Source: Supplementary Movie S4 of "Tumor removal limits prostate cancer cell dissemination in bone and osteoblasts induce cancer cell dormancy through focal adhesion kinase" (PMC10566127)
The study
The authors study how human prostate cancer cells spread to bone and how cell types of the bone environment affect them, using mouse xenografts and co-cultures. Part of the work concerns focal adhesion kinase (FAK).

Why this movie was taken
To follow FAK in living cancer cells sharing a dish with bone-forming cells. C4-2B human prostate cancer cells overexpress mouse FAK tagged with GFP (green). If this is S4, they are mixed with mouse MC3T3-E1 osteoblasts, which carry no label. Single green-channel panel, live imaging on an IncuCyte. The printed clock (days, hours, minutes) runs from 0 to 3 days; frames are probably about 2 h apart, inferred from the frame count. No scale bar seen in the frames supplied.

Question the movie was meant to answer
Where is the GFP-FAK signal within the cancer cells over three days in this culture, and does its distribution change?

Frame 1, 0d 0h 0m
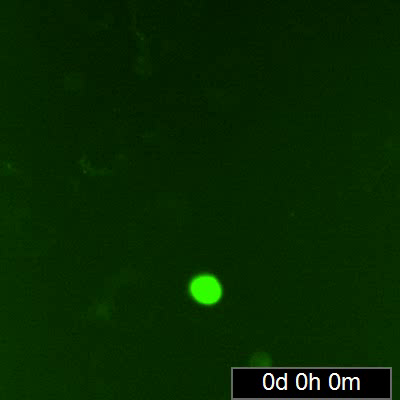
The system is a human prostate cancer cell meeting the surface that bone-forming cells provide. C4-2B cells, a bone-metastatic line, carry GFP-tagged FAK. FAK is a cytoplasmic tyrosine kinase; in other adherent cells, matrix-bound integrins cluster and recruit it through talin and paxillin to focal adhesions, where it autophosphorylates, binds Src and drives adhesion turnover, migration and survival signalling. A diffuse pool remains in the cytosol, and some FAK can enter the nucleus. If this is the osteoblast co-culture, unlabelled MC3T3-E1 cells share the dish and could supply collagen-rich matrix and secreted factors. The experiment asks whether FAK shifts between these pools over three days. GFP reports where FAK is, not whether it is active.

At the start, one strongly expressing cancer cell is compact and nearly round, without protrusions, as expected of a cell that has not yet spread, probably because it was recently plated; a rounded mitotic or dying cell could look similar. GFP-FAK appears to fill it, with no separate adhesion spots, but the signal is saturated, so nucleus, cytosol and membrane cannot be told apart. A second round cell nearby is far dimmer, perhaps a low expresser or out of focus. Faint irregular patches elsewhere may be weakly fluorescent osteoblasts or debris.

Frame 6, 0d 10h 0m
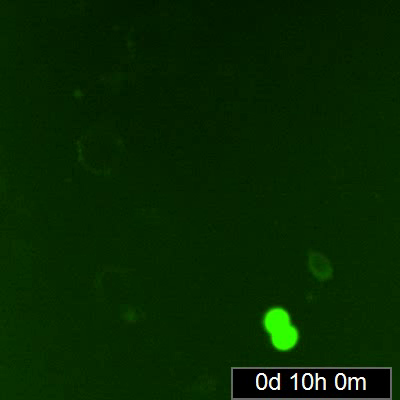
The strongly expressing cancer cell completes a division: it is single at 6 h and a joined pair by 8 h, each daughter slightly smaller than the parent, as expected when one volume is split in two. This argues against it dying. It had been round for at least 6 h, far longer than mitosis usually lasts, so poor spreading, rather than mitosis alone, probably explains its shape. The daughters stay in contact and round at 10 h, turned relative to each other, and saturation still hides how FAK is distributed. The cell also moved two to three diameters without visible protrusions, perhaps because it is loosely attached and carried by unlabelled neighbours.

The dim cell, probably the earlier one relocated, goes from round to tapered, suggesting it is attaching. Its centre is about a third paler than its rim, which suggests mostly cytoplasmic or cortical GFP-FAK, with less in the nucleus. A faint speck stays near it, probably debris. The faint patch I called possible debris closes into a dotted ring around a dark disc, wider than a round cancer cell. Similar rings occur where these cancer cells grow with other unlabelled stromal cells but not where they grow alone, so this is probably an osteoblast, with autofluorescent granules around its nucleus rather than FAK.

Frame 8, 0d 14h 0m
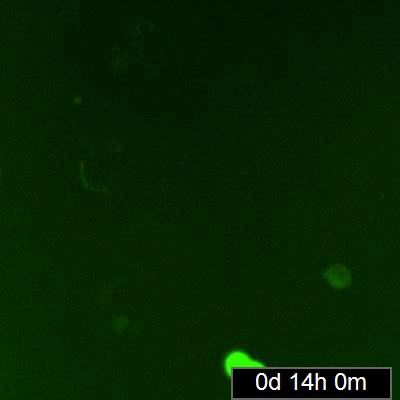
The two daughter cells stay joined and travel together about two cell diameters, mostly by 12 h, then slow while their shared axis keeps turning. Cell-cell adhesion probably holds them together, though an unfinished cytokinetic bridge could too. Their visible outlines remain round and smooth, so unseen neighbours or fluid could be carrying a weakly attached pair; nothing here shows FAK-driven crawling. The dim cell heads a different way, which rules out stage drift as the whole explanation.

The dim cell rounds up again by 12 h, and its small point then sits on a different side at 14 h. Its taper at 10 h was therefore not steady progress toward attachment, as I suggested; its contacts are probably short-lived. Its GFP-FAK rim fades into a more even signal by 14 h, likely because a thicker cell puts cytoplasm over the nucleus, rather than FAK entering it.

The osteoblast ring brightens along one side and shifts position. Its granules are probably redistributing as that cell moves, a reminder that the layer under the cancer cells is not still.

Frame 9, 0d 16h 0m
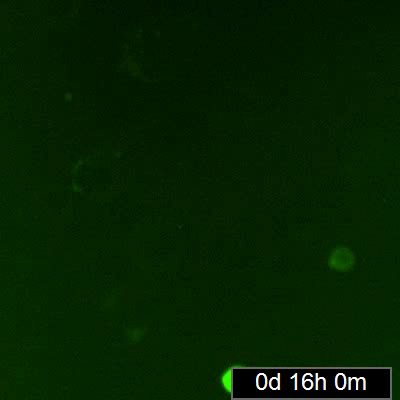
The dim cancer cell lets go of its latest contact: the point it held at 14 h is gone, and it is round again after moving about half a cell diameter. This fits brief contacts that do not mature into stable spreading, though whether it pulls itself or is moved by unlabelled neighbours is unknown.

A paler, off-centre area, probably the nucleus, is again visible inside a brighter rim of GFP-FAK, fuller on one side. The rim's return in a round cell weakens my explanation that cell thickness hid the nucleus; cell rotation or focus may explain these changes just as well. Nothing suggests that FAK is steadily shifting between nucleus and cytoplasm.

The strongly expressing pair moves about half a cell diameter away from it, but the timestamp now hides most of the pair, so whether the daughters remain joined cannot be judged. The osteoblast ring becomes beaded and curves at its opposite end, as granules shifting around its nucleus would look.

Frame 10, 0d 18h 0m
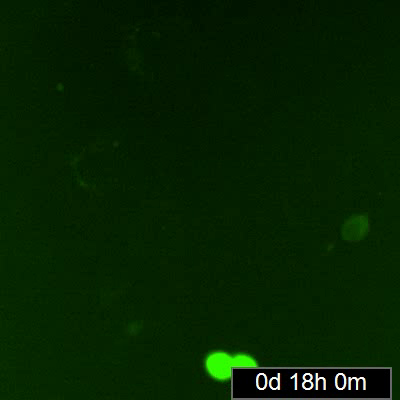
The dim cancer cell changes from round to a blunt point and moves a little over one cell diameter, with the point facing roughly the way it travelled. On the opposite side, just outside where its edge was at 16 h, a small faint spot appears. A stretched tail or a fragment torn from a rear contact could look like this, but a similar speck stayed near the cell from 4 to 10 h, so the same debris, hidden for a while, is at least as likely. Shape and direction still hint that the cell pulls itself along, though being carried by neighbours remains possible.

GFP-FAK is now slightly stronger toward the pointed side and the paler centre is less distinct. Cytoplasm gathering there could explain this without recruitment to adhesions, none of which are resolved.

The strongly expressing daughters emerge from behind the timestamp still touching, about 10 h after first appearing as a pair, so mutual adhesion now seems likelier than unfinished cytokinesis. The osteoblast ring stays in place but becomes fainter and more broken.

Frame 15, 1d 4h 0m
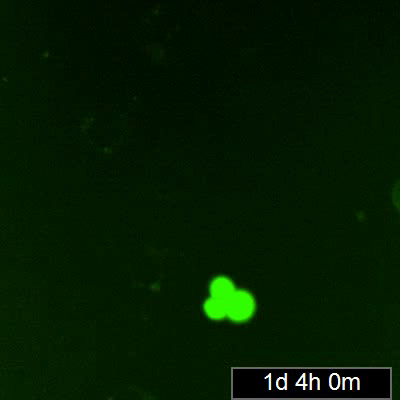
One of the two strongly expressing daughters divides between 26 and 28 h, replacing one round cell with two smaller ones beside its larger, undivided sister. The sizes fit one volume split in two, making this likelier than a third cell joining. This lineage has gone about 20 h between divisions, so it proliferates without visible lasting spreading; in other work, control cells of a related line divided at intervals from about 20 to 48 h (PMC6901558). One daughter briefly forms a point at 22 h but is round by 24 h. The cells remain together, consistent with mutual adhesion, while saturation still hides any GFP-FAK redistribution.

The dim cell rounds up by 20 h and drifts away from its small spot, which persists separately. An intact tail is therefore unlikely, and my case for self-propulsion weakens. Its GFP-FAK is nearly even from 20 to 24 h; at 28 h too little of it is in view to judge. A small bright body, far brighter than the dim cell, shows at the field edge from 20 to 26 h, perhaps a fragment of another cancer cell.

The cells, spot and osteoblast ring jump together after 26 h, indicating a mostly field shift rather than migration.

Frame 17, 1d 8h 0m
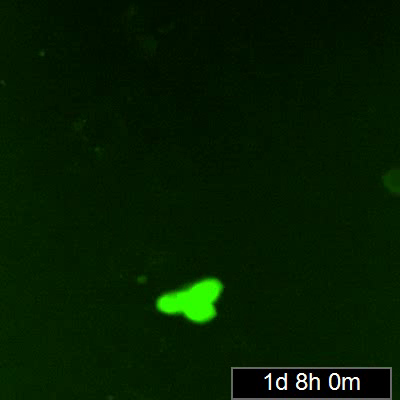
The strongly expressing cancer cells stop being simple spheres, which is the clearest sign so far that this lineage is polarising or gripping its surroundings. By 30 h the three cells pack more tightly, as stronger cell-cell adhesion could cause. By 32 h two of them stretch outward in roughly opposite directions while the third develops a blunt corner. The two young daughters may be attaching after division, with actin pushing and new contacts pulling. The cluster's total area does not obviously grow, so this is elongation rather than full flattening, and it may be transient like the point at 22 h. The cluster travels about one cell diameter beyond the field drift, mostly before it elongates, so the elongation does not explain most of that movement. Saturation hides whether GFP-FAK gathers at the extended ends.

The dim cell comes partly back into view with a fairly even signal, again showing no lasting rim. The speck it left behind, visible at 30 h, is gone by 32 h, perhaps detached, degraded or out of focus.

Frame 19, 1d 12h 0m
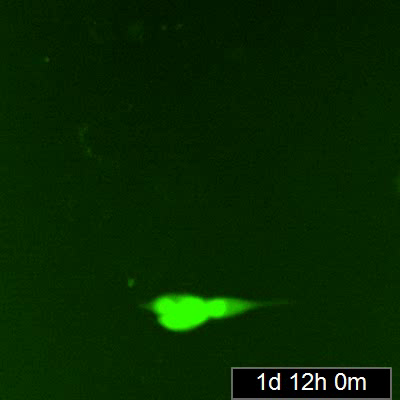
The strongly expressing cancer cells now grip and stretch, the first sustained spreading of this lineage. Fastest by 34 h, one end cell draws out into a taper with a thin process more than a cell diameter long. The opposite end sends out a shorter point, while a round cell still bulges between them. Both processes persist at 36 h, so unlike the point at 22 h this is not a brief contact. The long process reaches slightly farther while the cell bodies shift the other way, as expected if its tip is anchored and under tension. Actin-driven outgrowth along matrix or an unseen osteoblast is probable.

Stretching thins the cytoplasm enough to lift GFP-FAK out of saturation: it grades smoothly from the bodies into the processes, with no bright tip spots. A diffuse pool following cell thickness explains this; small or basal adhesions could be missed. The cluster's outline has also grown, so my "elongation rather than flattening" no longer fits well. The dim cell has almost left the field.

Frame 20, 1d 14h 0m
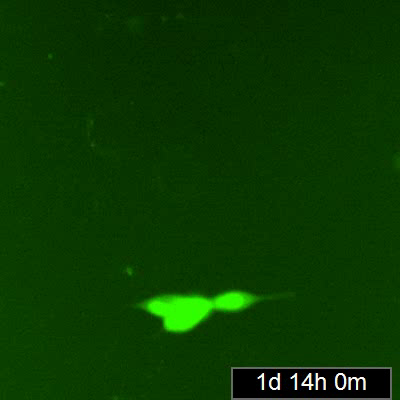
The end cancer cell hauls its body toward the tip of its long process and begins to pull away from its sisters. Between 36 and 38 h its body advances roughly half a cell diameter, while the process tip barely moves beyond the small field drift. The broad taper of cytoplasm is drawn up into a compact oval, and contact with the cluster narrows to a waist. An anchored tip with actomyosin contraction behind it would do this, and it is the best evidence yet for self-generated traction, though an unseen neighbour may be the anchor. The waist remains continuous, so adhesion is strained, not broken.

The opposite end extends its point slightly outward, and the bulging sister becomes angular toward the waist, as expected in a cluster pulled both ways.

GFP-FAK still fades smoothly along the processes without tip spots. The brighter end cell probably reflects regathered, thicker cytoplasm; the whole background also rises, so this is not evidence of more FAK.

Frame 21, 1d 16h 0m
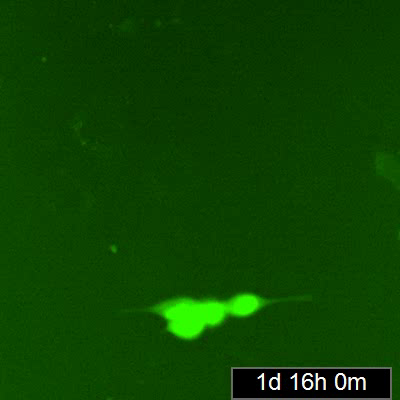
The cluster is now pulled from both ends. The cancer cell opposite the end cell turns its short point into a thin process about one cell diameter long. Its body shifts away from that tip, so both outgrowth and stretching probably contribute. The end cell rounds but keeps its process, whose tip advances about half a diameter beyond the small field drift. The anchor I inferred at 38 h was therefore not fixed; the tip may have renewed outgrowth, or its support may be moving. The bridge to its sisters grows fainter but stays continuous, so adhesion still holds.

The central mass splits into more distinct lobes, suggesting four cells in all. The undivided sister may have divided, though rearrangement of overlapping cells could look the same.

GFP-FAK remains smooth along both processes, without resolved adhesion spots. A nearby speck moves separately from the field, as if an unlabelled cell carries it. A faint, angular cell comes into view near where the dim cell left; if it is the same cell, it has gone from round to attached and flatter.

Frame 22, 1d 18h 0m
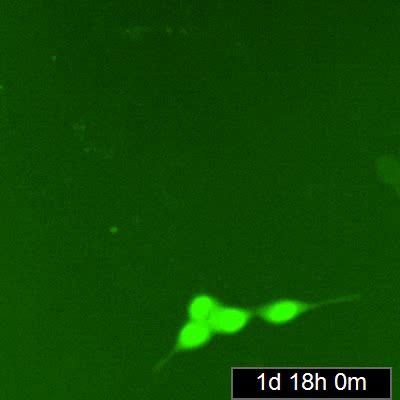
The end cancer cell now migrates as a polarised spindle and has nearly broken from its sisters. Its body advances over one cell diameter while the process tip moves at least as far, more than field drift explains. Renewed outgrowth with the body pulled behind fits this better than a fixed anchor, although a moving neighbour could carry both. The waist has thinned to facing points joined by, at most, a faint thread, probably the last strained adhesion.

The remaining mass opens into three cells, confirming four in all and making division of the undivided sister likely. The earlier opposite process is gone and another points in a new direction, apparently from the lower cell while the upper one is round. One process probably retracted as another grew, though rotation of the cluster could also explain it.

GFP-FAK dims where the cells meet and grades smoothly into their processes, showing no resolved enrichment at junctions or tips; saturation still hides the cell interiors.

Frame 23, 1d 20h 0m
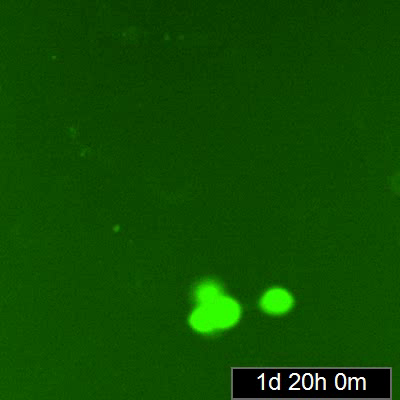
The cancer cells let go of the surface and round up, ending about 8 to 10 h of stretching. The end cell loses its long process and becomes a smooth oval. A gap about half a cell diameter wide now separates it from its sisters, but a very faint strand still lies in the gap, so the last link may be thinned rather than parted. Its body does not advance toward the former tip but shifts slightly back, which suggests that tip contacts released and the process was drawn in. The migrating spindle I described at 42 h was therefore a temporary state.

The three sisters also lose their process and pack into a tight clump, as cortical contraction and mutual adhesion would produce; one has a blurred edge, perhaps because it sits higher than the others. Both ends releasing within 2 h hints at a shared cause. The field hardly moves, which argues against a jolt to the dish, and groups of these cells grown without osteoblasts can also round up together within a few hours, so a contracting osteoblast layer is possible but not needed. Mitotic rounding could explain single cells, but less easily all of them.

Rounder, thicker bodies return GFP-FAK to saturation, so its distribution is hidden again.

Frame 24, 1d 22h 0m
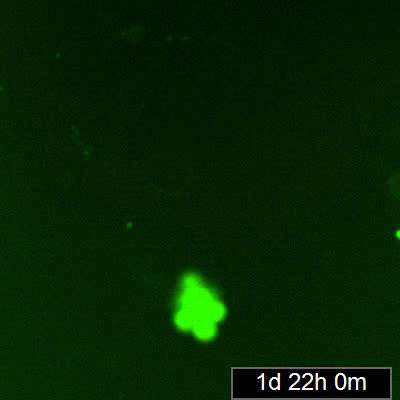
The detached end cancer cell has most likely rejoined its sisters, so the break at 44 h was incomplete or reversible. The isolated oval is gone, and the former three-cell clump is now one larger mass with a footprint close to that of the clump plus the lost cell. The faint strand seen at 44 h, shortening by actomyosin contraction, could have reeled the cell back; unlabelled neighbours could also have pushed it, and cadherin adhesion could hold the regrouped cluster together. The joining itself fell between frames. The bright body back at the field edge is unlikely to be the end cell, because a similar one was already there from 20 to 26 h, while this cell was still in the cluster.

The mass shows about five lobes, several smaller than the cells at 44 h. With four cells counted before, one may have divided during the rounding, but overlap could also produce this.

The cluster moves about half a cell diameter against the small field drift, away from where the end cell had been heading. Its top narrows, but no long process reappears. GFP-FAK remains saturated inside the cells, and the darker background means brightness cannot be compared with 44 h.

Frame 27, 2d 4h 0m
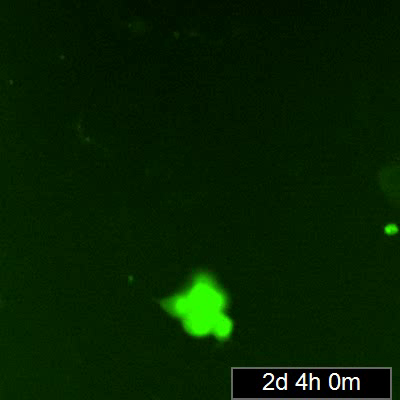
The cancer cells hold together as one cluster while members at its edge take turns probing outward. One cell sharpens to a point by 48 h and shows a faint tip by 50 h, then rounds up by 52 h as a cell on the opposite side spreads a thin fan ending in a fine point. The first contact probably failed to mature, while actin pushing builds the second. With little net movement of the cluster, these opposed, alternating probes do not add up to directed migration.

GFP-FAK dims smoothly across the thin fan without resolved tip spots, consistent with a diffuse pool following thickness. The blurred uppermost lobe probably sits above focus.

The bright body at the field edge, now fully visible, is much smaller than a cluster lobe and mottled, perhaps a dying cell or fragment, which fits the end cell having rejoined the cluster. A nearby speck moves steadily about two cell diameters against the slight field drift, suggesting transport by an unlabelled cell.

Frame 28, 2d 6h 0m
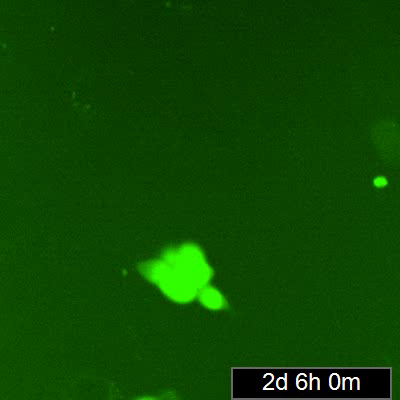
The cluster is again being pulled both ways. The cancer cell with the fan keeps its hold, so this contact has outlasted the earlier point: its tip advances about half a cell diameter beyond the large field shift, and the main mass follows by nearly as much. On the opposite side, the small end cell stays almost in place relative to the field, turns oval and puts out a short point, while its junction with the cluster thins to a neck. Traction from the fan against an anchored end cell probably strains their adhesion, though unlabelled neighbours moving apart could do the same. My "alternating" probes are now simultaneous, and the cluster makes a small net move toward the fan.

GFP-FAK fades smoothly into both protrusions, with no resolved tip spots, and saturation hides the bodies. The upper lobe sharpens, perhaps by settling toward the focal plane. The nearby speck again moves against the field shift, consistent with transport by an unlabelled cell.

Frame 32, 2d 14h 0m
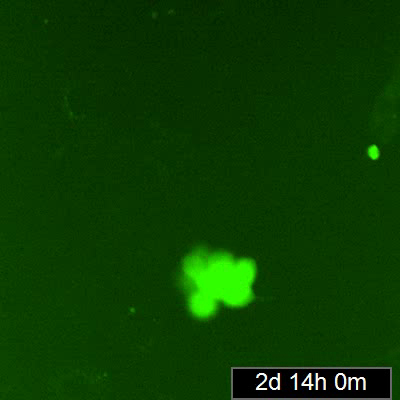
The cancer cells spread as a group, then most of them let go. From 56 to 60 h the fan lengthens and the cluster stretches into a chain, with a thin process at each end as opposing traction would produce. By 62 h the fan side has collapsed, its process is gone and the cells are rounded lobes. A faint thread persists at the other end, where the edge has advanced. Contraction toward that surviving contact probably carries the cluster about one diameter away from the fan, reversing its earlier small move. As at 44 h, the state lasts only hours; neighbours could also be pulling. The opened chain shows at least seven cell bodies, so divisions hidden in the clump are likely.

Flattening brings GFP-FAK below saturation in several cells, and here it does not leave a dark nucleus. At 58 to 60 h it peaks in a compact, nucleus-sized oval at about twice the level of the surrounding cytoplasm, without adhesion spots. In the same cells cultured alone, spread cells show a darker nucleus in brighter cytoplasm, as the dim cell did at 10 and 16 h. Nuclear FAK is therefore a serious possibility, although cells piled in a cluster are thickest at the nucleus, and no nuclear marker separates the two. Rounding at 62 h brings saturation back.

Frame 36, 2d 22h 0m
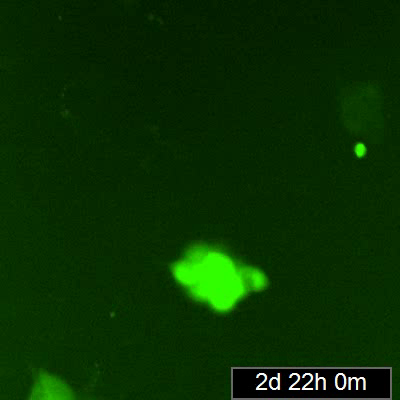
The cancer cells first finish letting go, then probe the surface again. By 64 h the last thread is gone and the cluster is a tight mass, as cortical contraction and mutual adhesion would produce; it stays compact to 66 h. At 68 h a small cell pushes out to a point, but by 70 h it is rounded on a neck while the opposite end sharpens. The cluster hardly travels, so these brief contacts still give no directed migration.

The extruding cell is thin enough to escape saturation. By 70 h its GFP-FAK peaks in a compact core in the outer body, with a paler zone toward the cluster. The core resembles the bright ovals at 58 to 60 h and could be a nucleus holding FAK; a thick cell body beside a thin neck, or a nucleus excluding FAK in the paler zone, could look similar. No adhesion spots are resolved.

From 66 h a tapered, flatter cell enters at the field edge and broadens, probably another, lower-expressing cancer cell. Its GFP-FAK rises smoothly inward with no dark nucleus in the visible part. Elsewhere, a large faint cell broadens and shifts together with the bright small body, against a nearly steady field, supporting passive carriage by neighbours.

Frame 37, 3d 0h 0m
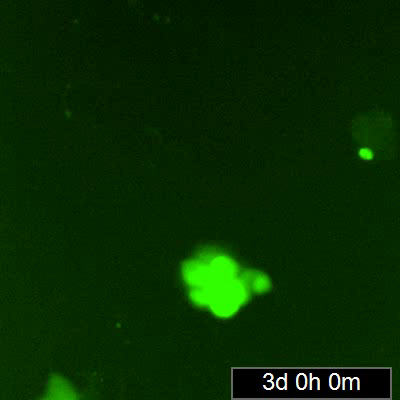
The cancer cells end the movie as a rounded, cohesive cluster. The end that had sharpened at 70 h draws back into a blunt lobe, so that contact also failed to mature. Clefts deepen between the cells, leaving about six visible lobes, as cortical tension rounding each cell against its neighbours would produce; no new division is evident. The cluster moves little beyond the field drift.

The small extruded cell stays attached by its neck. Its GFP-FAK remains strongest in a compact, roughly nucleus-sized core in the outer body, about 1.5 times the paler zone beside it, which is now part of the neck side rather than a dark disc. This weakens my excluded-nucleus reading; nuclear FAK or thicker cytoplasm remain possible.

The large faint cell moves on its own until it borders or overlaps the small bright body, which turns but mostly follows the field. This weakens my claim that they travel together by passive carriage.

Over three days, grip and release recur. GFP-FAK in thin processes follows cell thickness, but the late flattened cells lack the dark nucleus seen in the dim cell early on. A shift toward the nucleus is possible; saturation keeps me from following it in any one lineage.

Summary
C4-2B cells use integrin contacts to grip a surface and actomyosin to pull on it. In other adherent cells, FAK helps turn these contacts over, while cadherins can hold neighbours together. Here one round, strongly GFP-FAK-expressing cell divided by 8 h, and one daughter divided again by 28 h without lasting spreading. From about 32 to 42 h the lineage elongated and put out long processes, and one end cell, among four now visible, nearly tore free. By 44 h the processes had withdrawn and that cell sat apart, perhaps still on a faint strand; by 46 h it had probably rejoined. A second cycle followed: a fan and then a stretched chain of at least seven cell bodies formed between 52 and 60 h, most contacts released by 62 h, and the group was compact at 64 h. It ended at 72 h as a rounded cluster. Grip therefore came in episodes, with little sustained migration, although unlabelled neighbours may have moved or pulled the cells. Faint granular rings, also seen with other stromal cells but not with cancer cells alone, are probably osteoblasts, supporting a co-culture.

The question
The movie answers this partly. In processes and thin fans GFP-FAK is diffuse and fades with cell thickness, without resolved adhesion spots. Around the nucleus the picture differs between cells. The dim cell has a paler centre and brighter rim at 10 and 16 h, suggesting less nuclear FAK, and is more even at 14 and 20–24 h. When strongly expressing cells flatten at 58–60 h, the signal instead peaks in compact, nucleus-sized ovals, about twice the surrounding cytoplasm, and the extruded cell has a similar core at 70–72 h. In the companion movie of cancer cells alone, spread cells mostly show darker nuclei. FAK can enter the nucleus when cells lose anchorage or when it is inhibited (PMC4407832), so a late shift toward the nucleus is plausible. It is not proven: these are different cells, piled cells are thickest at the nucleus, saturation hides most of the time course, and there is no nuclear marker.

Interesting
First, the late flattened cells lack the dark nucleus that the same cells show when cultured alone. Osteoblasts, or weak anchorage in this culture, might favour nuclear FAK, which can scaffold p53 degradation independently of its kinase activity (PMC11298715). I am confident of the bright ovals, not of their being nuclei; add a nuclear dye and confocal sections at unsaturated exposure, and compare FAK lacking its nuclear localisation signal.

Second, both ends of the stretched group released within one 2 h interval, by 44 h, and most contacts released again by 62 h. A group of cancer cells cultured alone also rounded up within 2 to 4 h, so the cause may lie within the cells, such as tension building until adhesions fail, though osteoblast movement could add to it. I am confident of the release and unsure of the trigger; label the osteoblasts, image every few minutes, and use traction force microscopy or mild myosin inhibition.

Third, the end cell moved away by 44 h and seems to have rejoined by 46 h, so cohesion may limit escape and keep a clonal cluster together. Rejoining is likely but fell between frames; follow individually labelled nuclei and membranes at short intervals, with cadherins blocked or intact.

